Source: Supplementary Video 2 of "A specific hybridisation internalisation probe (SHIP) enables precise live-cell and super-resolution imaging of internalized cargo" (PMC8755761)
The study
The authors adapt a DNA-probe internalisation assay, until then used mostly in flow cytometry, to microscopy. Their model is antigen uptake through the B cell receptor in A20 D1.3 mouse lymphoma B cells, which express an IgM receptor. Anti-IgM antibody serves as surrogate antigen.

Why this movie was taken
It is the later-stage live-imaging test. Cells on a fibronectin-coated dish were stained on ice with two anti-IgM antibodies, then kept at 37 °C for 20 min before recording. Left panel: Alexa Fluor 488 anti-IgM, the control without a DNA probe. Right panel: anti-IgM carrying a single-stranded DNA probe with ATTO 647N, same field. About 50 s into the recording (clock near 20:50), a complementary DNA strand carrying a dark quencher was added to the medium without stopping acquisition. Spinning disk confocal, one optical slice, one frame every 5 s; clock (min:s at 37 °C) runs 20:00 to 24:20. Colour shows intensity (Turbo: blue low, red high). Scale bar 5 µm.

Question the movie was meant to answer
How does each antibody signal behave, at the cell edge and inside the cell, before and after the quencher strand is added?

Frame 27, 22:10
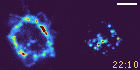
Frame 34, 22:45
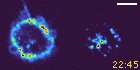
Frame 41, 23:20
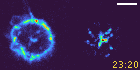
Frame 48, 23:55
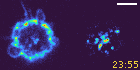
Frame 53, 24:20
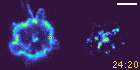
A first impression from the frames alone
An endosome moves outward, brightens and waits at the membrane without being quenched. Seen: a probe spot moves outward from 23:25-23:35, becomes much brighter than its precursors and reaches the rim by 23:50. It stays there to 24:20, gaining a companion. Inference: fusion with the surface would expose its probe to quencher and darken it within a frame or two, as happened to the rim. About 30 s beside the membrane without darkening therefore suggests docking, tethering or cortical trapping without exposure. The brightening may be cargo merging or movement into focus. Whether this is stalled recycling, peripheral processing or incidental parking is unknown.

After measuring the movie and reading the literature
An endosome parks under the membrane, staying lit
One antigen-carrying endosome in a B cell moves back out to about half a micrometre inside the membrane crest and stays lit for the last 35 s of the movie, which shows that its cargo was still enclosed but not that it was docked or held back from fusing.

What cannot be settled comes first: this cell has no z-stack, no compartment marker and no recorded fusion, so contact with the membrane, docking and the cause of the brightening are all untested. The claim rests on one event in one cell.

A B cell swallows receptor-bound antigen into endosomes. A quencher strand then darkens probe on the surface but not inside, so a spot that stays bright at the rim is still enclosed. The first reader saw one endosome move outward, brighten and wait at the membrane unquenched, and suggested docking or trapping.

The spot is real. It is 1.1-1.4 µm inside the AF488 crest at 23:25-23:30, steps out, steps back, and from 23:45 to the last frame stays mostly 0.5-0.85 µm inside the crest. Rim probe fell from 121 to 10 within two frames of quencher, whereas this spot's peak stayed at 89 or more. Shielded cargo is therefore shown; absence of fusion is inferred.

The journey is probably not a one-way delivery, because spots held the same near-rim sector earlier and the authors' overlay draws a loop there. The brightening coincides with two neighbouring spots becoming one, though the one (628) exceeds their sum (493). Two distant spots and the total (+26%) rise too, but the median spot did not (ratio 0.98), so a slice-wide focus change is not supported; local overlap, merging or vertical movement remain. The spot then dims while parked. The companion is about 1 µm away and not at the membrane.

Lingering unquenched near the rim is repeated but not universal: 9 of 51 stays here and 18 of 104 in Movie 1 last eight frames or more, while the median is two to three frames. Moving outward and then staying is a minority behaviour, 2 of 21 eligible tracks here including this one, and 2 of 15 in Movie 1. A spot in Movie 6 behaves similarly but sits further inside. No sudden darkening was found, so there is no release event against which a stall could be judged.

The source paper says quenching 'unveiled numerous endosomes close to the plasma membrane' and circles such spots with Rab5 and Rab7. Related papers describe antigen vesicles retained at the B cell periphery. What is left as new is one in-out-and-stay path. I conclude ordinary peripheral residence, about 75%; tethered recycling about 10%. Volumetric imaging, a Rab11 or exocyst marker and recorded quench events at the rim would decide.

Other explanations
1. Docked or tethered recycling vesicle (about 10%). For: steady distance after 23:45, a stay longer than most, and tethering for tens of seconds known in other cells (PMC8440521). Against: 0.5-0.85 µm inside the crest in a confocal slice; 0 sudden darkenings found among bright rim tracks of at least 4 frames in Movies 1 and 2 (the single abrupt end, f25, was recovered at 536 of 550 next frame), so no release event defines a stall.
2. Processing compartment actively kept at the periphery (about 10%). For: Rab5/Rab7-positive antigen spots at the rim in Fig 4B; peripheral early MIICs described by the group. Against: no marker here.
3. Cargo merger as cause of brightening (about 50% as a contributor, compatible with the main reading). For: two spots become one. Against: one-slice overlap looks the same; 493 vs 628.
4. Focus or vertical movement as cause of brightening (about 35% as a contributor). For: two distant spots and the total rise together. Against: median spot unchanged, core unchanged.
5. Incompletely quenched surface cluster (about 4%). For: Movie 6 keeps a bright top rim after quencher. Against: rim here fell to about 8% and the spot came from inside.
6. Kiss-and-run or loss of quencher activity by 24 min (about 1%). Not tested.

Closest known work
Nearest opened: PMC8755761 (source). Same cell; unquenched endosomes near the membrane reported, this track drawn but not discussed. Left as new: only the description of this one in-out-and-stay path.
PMC10649364 (opened, passages): peripheral early MIICs, and smaller antigen vesicles often retained in the periphery. Same residence; no quench test of one vesicle moving outward.
PMC9468668 (opened, passages): internalised antigen close to the plasma membrane, peripheral Rab7 vesicles. Same place; no dwell test in the passages read.
PMC8440521 (opened, passages): exocyst tethering of recycling vesicles for tens of seconds with fusion read-out. Same timescale; different cargo and cells.
PMC4571095 (opened, passages): transferrin vesicles collect beneath the membrane when fusion SNAREs are depleted. HeLa, perturbed.
Hernández-Pérez et al. 2020 J Cell Sci: known only as cited there, not opened. PMC6763463: search result only, not opened.

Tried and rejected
Slice-wide focus change as the main cause of brightening: my first reading, withdrawn after a check (median spot ratio 0.98 at f41-43). Uniform display gain: rejected, core did not rise. 'Waiting at the rim is the norm': narrowed, since the median stay is 2-3 frames and outward-then-stay is 2 of 21 and 2 of 15 eligible tracks. Residual surface probe as the spot: rejected, rim residual 10 vs peak 89-158. Search for sudden single-spot darkening: none, but the test sees only tracks of at least 4 frames with 3x3 sum above 350. A guessed PMC id opened an unrelated Drosophila paper, discarded. Movie 6 spot: tracked by brightest pixel in a window against a fixed pre-quench rim, so distances are rough. Movies 4A and 5 by eye only. The radial rim finder fails in a few frames, e.g. 0.6 px for the lower-left spot in f44.

